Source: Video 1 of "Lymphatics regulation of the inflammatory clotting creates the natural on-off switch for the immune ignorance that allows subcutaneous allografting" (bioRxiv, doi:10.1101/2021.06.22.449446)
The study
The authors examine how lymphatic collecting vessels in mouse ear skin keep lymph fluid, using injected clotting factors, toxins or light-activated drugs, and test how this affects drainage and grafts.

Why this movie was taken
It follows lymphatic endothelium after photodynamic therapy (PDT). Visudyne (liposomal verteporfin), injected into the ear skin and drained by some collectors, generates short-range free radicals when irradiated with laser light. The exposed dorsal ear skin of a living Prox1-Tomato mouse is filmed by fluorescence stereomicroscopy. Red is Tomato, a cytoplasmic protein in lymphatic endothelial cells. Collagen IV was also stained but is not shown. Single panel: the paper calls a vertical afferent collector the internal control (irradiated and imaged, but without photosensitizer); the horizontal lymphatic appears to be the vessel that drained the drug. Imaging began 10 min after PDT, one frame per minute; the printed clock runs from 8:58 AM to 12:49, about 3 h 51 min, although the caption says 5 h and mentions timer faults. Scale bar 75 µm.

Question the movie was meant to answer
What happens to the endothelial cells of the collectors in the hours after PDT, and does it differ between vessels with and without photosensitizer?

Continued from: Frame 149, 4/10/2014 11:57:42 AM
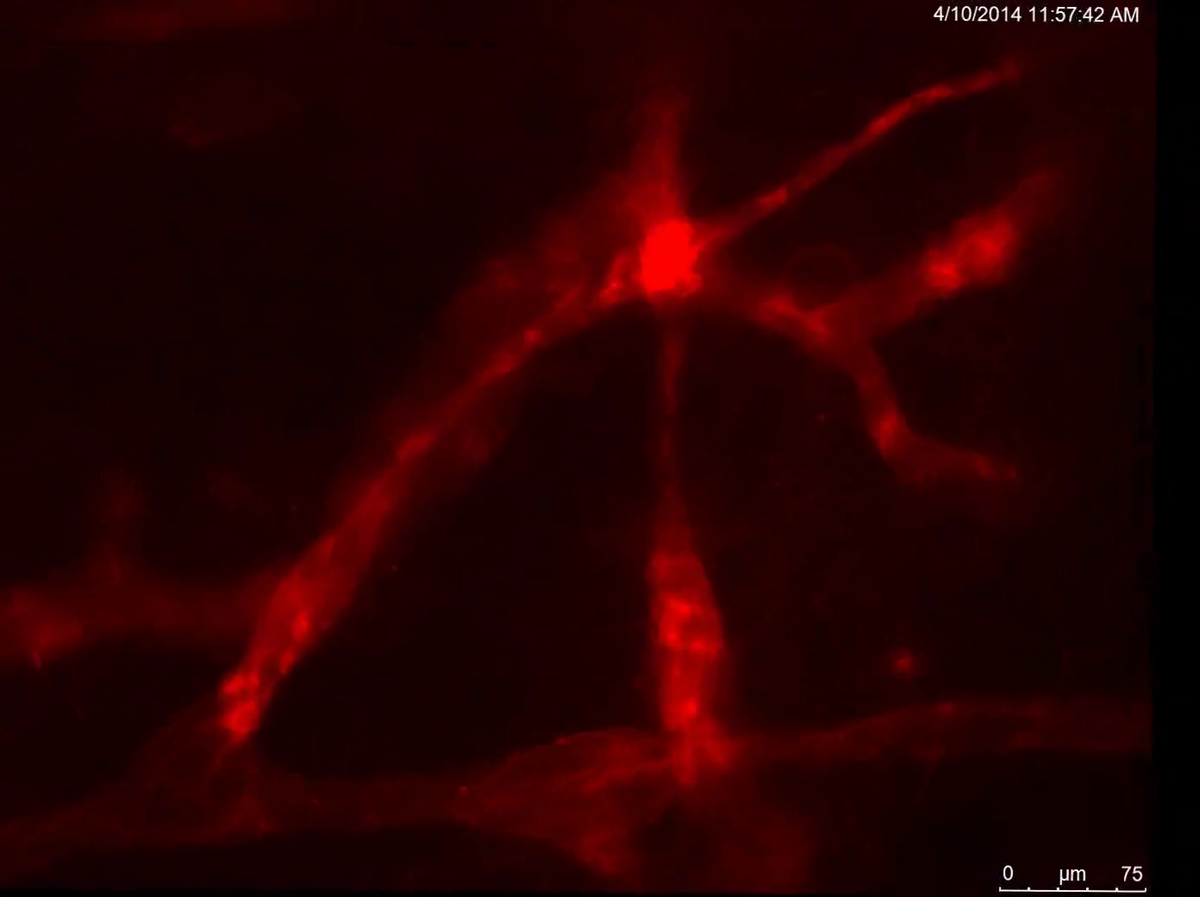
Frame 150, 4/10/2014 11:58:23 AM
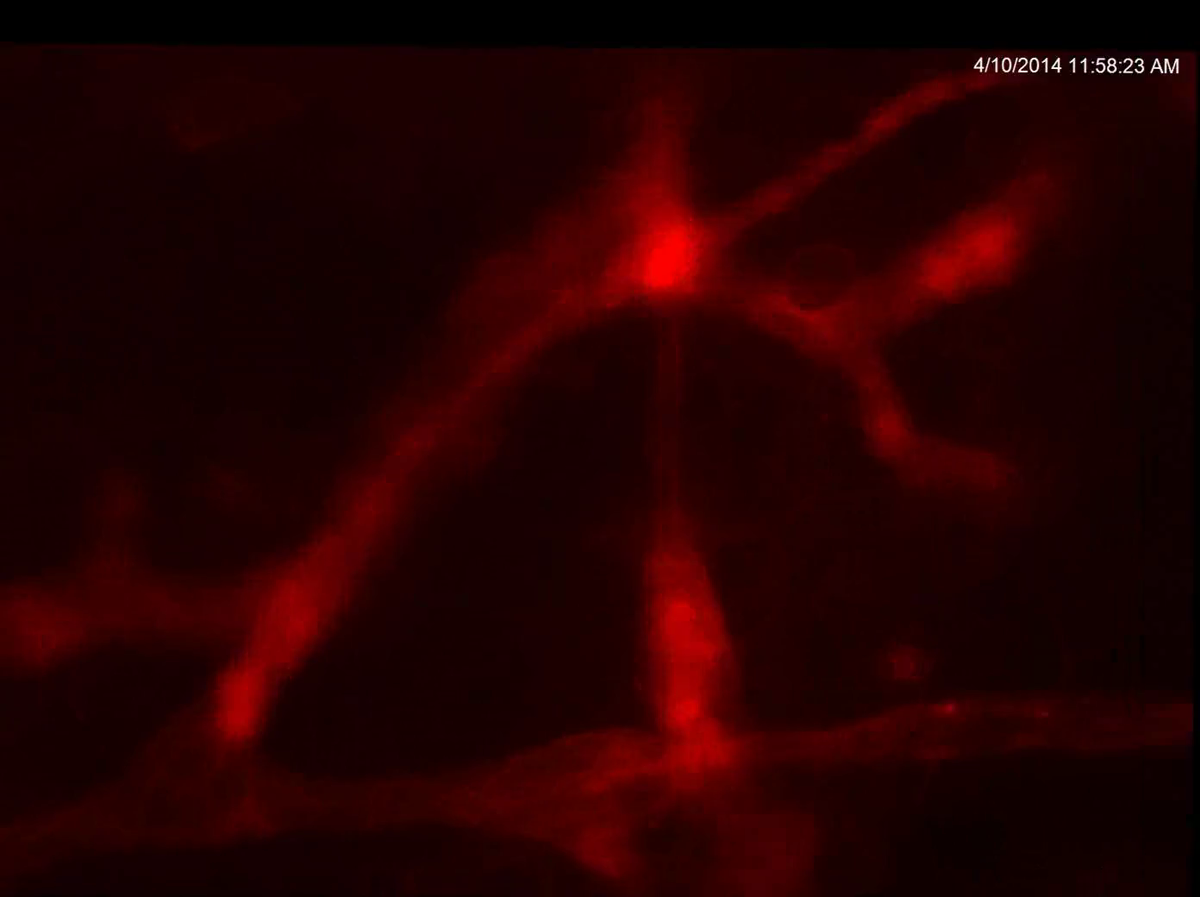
The endothelium probably did not change in these 41 seconds; the plane of focus did. The afferent, the arch and the side branches lose their cell-scale pattern together, while the drug-exposed collector beyond the afferent regains a better-defined wall with a few sharp puncta. Dying cells would not blur at once in both treated and untreated vessels, and the afferent and arch still hold plenty of Tomato, so this is not delayed death of the control endothelium.

The refocus shows that the treated collector still has a thin, dim wall and some fragments or shrunken cells, so its lining is depleted rather than erased. The large loss of cytoplasm over the first hours still stands, because this wall remains far dimmer than at the start. The lower side branch's tapered end looks blunter and broader now, but it gains no brightness and its lost cells do not reappear. Defocus has spread the faint remnant, and the emptying of that end stands.

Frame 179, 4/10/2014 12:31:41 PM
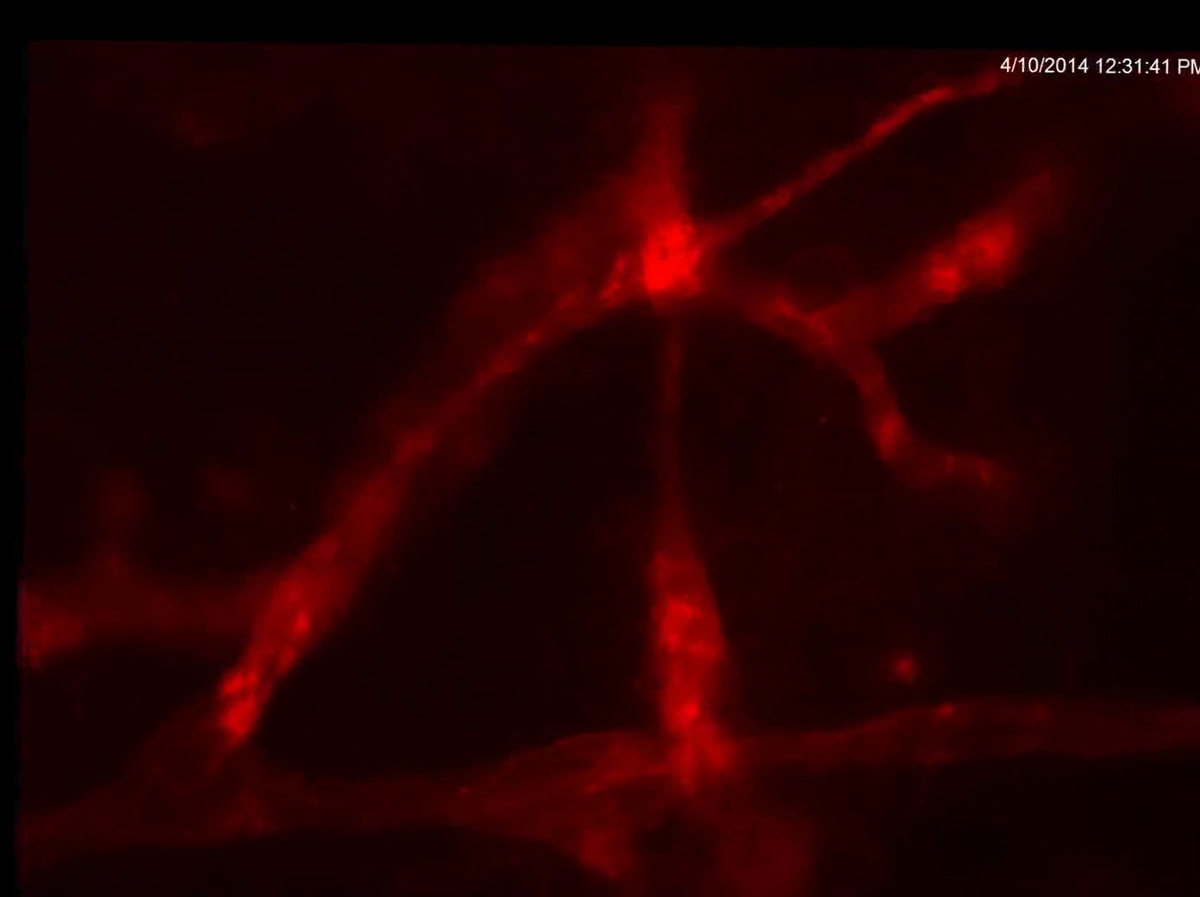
The drug-free endothelium is alive enough to hold its cytoplasm more than three hours into imaging. The afferent, the arch and the upper side branch show separate bright cells again by the next frame, at 11:59, and the pattern then stays almost unchanged to 12:31. Emptied cells could not refill with Tomato within about a minute, so the blur was focus, as suspected.

The far end of the lower side branch does not recover with its neighbours. The refocus shows only the thin, tapering remnant with two or three small bright spots, still at about a fifth of its starting signal, so its cells really did empty. The segment above the bend stays bright, leaving another sharp border between lost and intact lining.

The treated collector does not recover either. Its signal is flat over this interval, at roughly a third of the start, with a thin wall and fine strands still visible at the junction. These may be collapsed remnants or a few cells still holding protein. The elongated cells at the arch's foot still end sharply at the dim remnant without visibly moving into it, so injury neither spreads nor is repaired here.

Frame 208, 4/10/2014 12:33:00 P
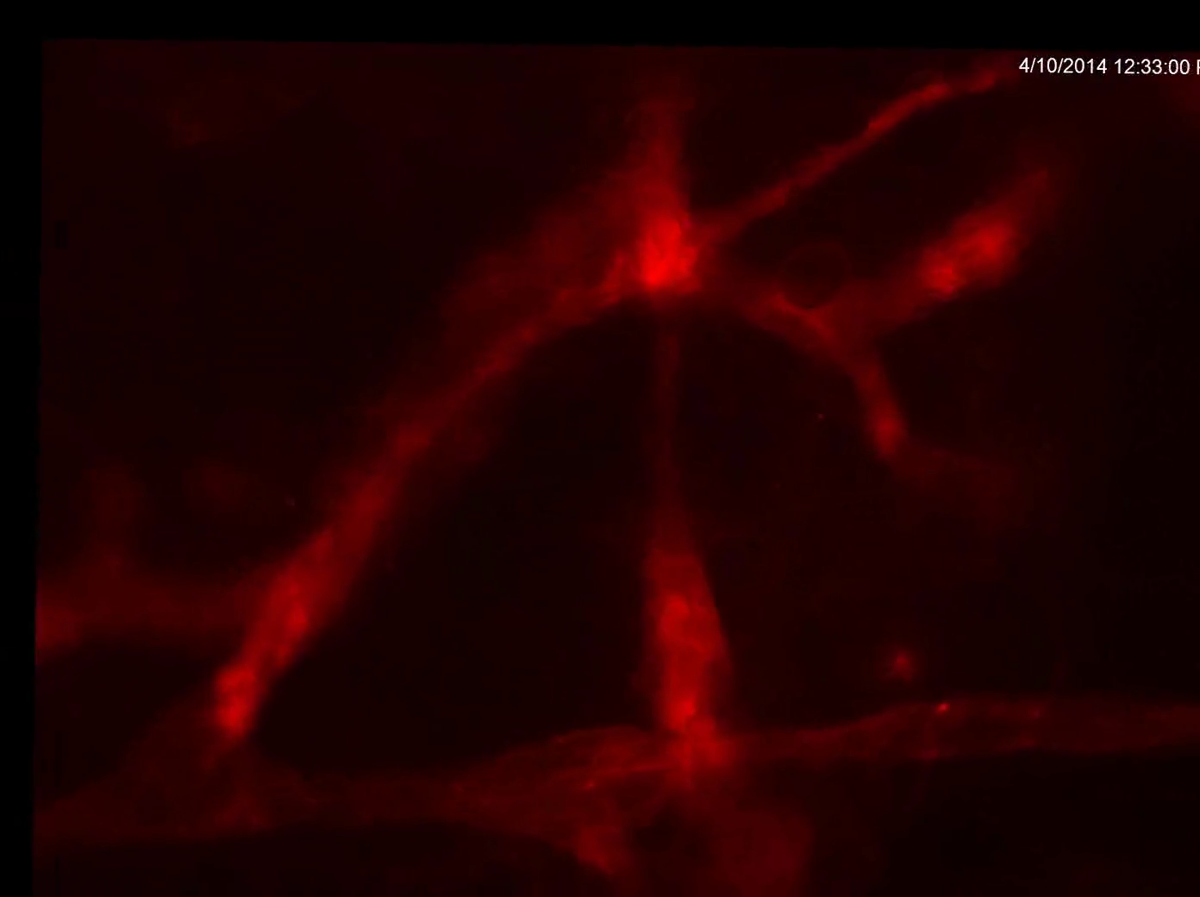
The endothelium shows no convincing new injury; the pattern again fits a shift in focal depth. The afferent, arch and upper side branch gradually lose their cell-scale detail and a little brightness. The thin remnant at the lower side branch's far end spreads into a broad, faint haze, losing its last small bright spots. Widening while dimming fits defocus, although the last protein there may also be leaking. The cells of that end had already emptied, so little hangs on the choice.

The treated collector instead becomes clearer beyond the afferent, with thin wall lines and a few sharp puncta, but its total signal hardly changes. Fine strands also persist at the junction, probably collapsed cell remnants or scattered cells still holding protein. Its lining therefore remains depleted but not erased, while the control afferent and the arch still carry bright cytoplasm to the injured border, with no visible ingrowth.

The clock gives 79 seconds, but the many frames recorded imply half an hour or more, so the change is slow drift of focus rather than a sudden event.

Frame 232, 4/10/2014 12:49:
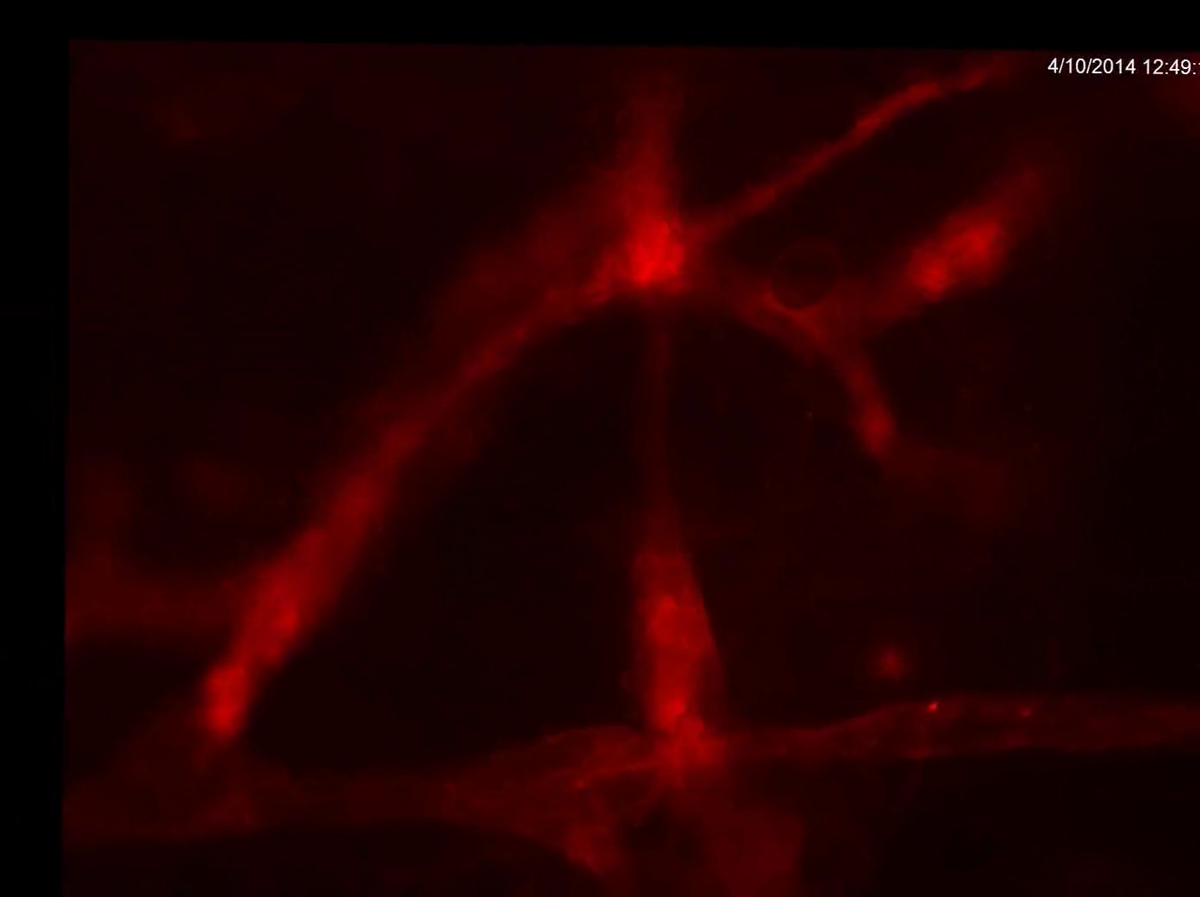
The endothelium has reached a plateau: no vessel segment clearly loses or regains cytoplasm over this last interval. The treated collector stays a thin, dim tube at about a third of its starting signal, with a few puncta and fine strands at the junction, so leakage has mostly run its course. What remains is probably collapsed cell remnants, perhaps with a few surviving cells. The afferent and the arch soften slightly, probably from residual defocus, but keep bright cytoplasm up to the injured borders. No neighbours visibly enter the depleted lining. The lower side branch's far end stays a faint haze, as expected of cells that emptied earlier.

Over nearly four hours on the clock, then, the collector that appears to have drained verteporfin lost most of its endothelial cytoplasm, mainly in the first two hours. The irradiated, drug-free afferent ends about a quarter dimmer, with its cells still visible, and part of that is defocus. This supports death confined largely to drug-exposed cells, with the lower branch's end as a late exception or a second drug-exposed site. Tomato alone cannot show how the cells died, whether the collagen IV sleeve survives, or whether the spared vessels still pump.

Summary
Lymphatic collectors drain skin through an endothelial lining, here filled with cytoplasmic Tomato. Light-activated verteporfin makes short-range radicals, so injury should stay in endothelium that took up the drug. At 8:58, ten minutes after PDT, most of the horizontal collector's endothelium still held Tomato, apart from one dim, beaded stretch. By 9:29 its lining at the junction had resolved into strands and lost about a tenth of its signal, probably as cells retracted and began to leak. From then to 10:42 the junction and the collector beyond it dimmed smoothly to about half or less. Around the arch's foot, single cells rounded, sometimes budded or brightened, and then switched off within minutes, at different times from about 9:55 to 11:27. The last distinct cell there emptied at a jammed clock reading of about 11:37, together with the far end of the lower side branch. Membrane rupture is the likely cause. The collector then persisted as a thin, dim tube until 12:49. The afferent and the arch kept their cytoplasm up to the injured borders, with no visible ingrowth. Blurring at 11:58 was probably defocus, because cell-scale detail in the spared vessels returned in the next frame, whereas the emptied side-branch end did not recover.

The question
The movie answers partly. The endothelium of the collector that appears to have drained the drug falls to about a third of its starting signal, mostly within two hours, while the irradiated, drug-free afferent stays near its starting brightness through 11:31 and ends about a quarter dimmer with its cells still visible. Comparing 8:58 with 10:42 and 12:31 shows this clearly. At 11:58 and 12:49 the collector's wall is relatively well defined yet still far dimmer than at the start, so defocus alone cannot explain the loss. One side-branch end also emptied, late and abruptly, so not every vessel outside the treated collector was spared. Tomato loss suggests membrane failure but does not identify the form of death; earlier work found propidium iodide in drug-draining collectors by 1.5 hours (PMC3978193). Drug location is not imaged, there is no pre-treatment frame, and one field with clock faults cannot establish general timing.

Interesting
1. The border between emptied and intact endothelium stays sharp at the afferent's base, at the arch's foot and, after about 11:40, at the bend of the lower side branch. In earlier work, undrained vessels directly connected to treated ones also stayed free of necrosis (PMC3978193). Valves may have kept drug from flowing back, but that is a guess, and why the side-branch end died so late is unknown. Imaging verteporfin fluorescence before irradiation and staining valves for integrin α9 would test it.

2. Endothelium in one collector empties in two ways: a smooth fade beyond the junction, and sudden single-cell losses around the arch's foot that several times follow a brightening. The fade may simply be many overlapping cells rupturing at different moments, and the brightening may be contraction before the membrane fails. I am sure of the two patterns, not the cause. Single-cell mosaic labelling with a membrane-impermeant death dye and drug imaging would separate these.

3. The emptied collector keeps a tube-like outline to 12:49. Its basement membrane may hold the shape and could guide regrowth, or some damaged cells may remain. The outline is clear, its support unknown. Matched collagen IV and VE-cadherin staining, a perfused tracer and imaging over days would test this.

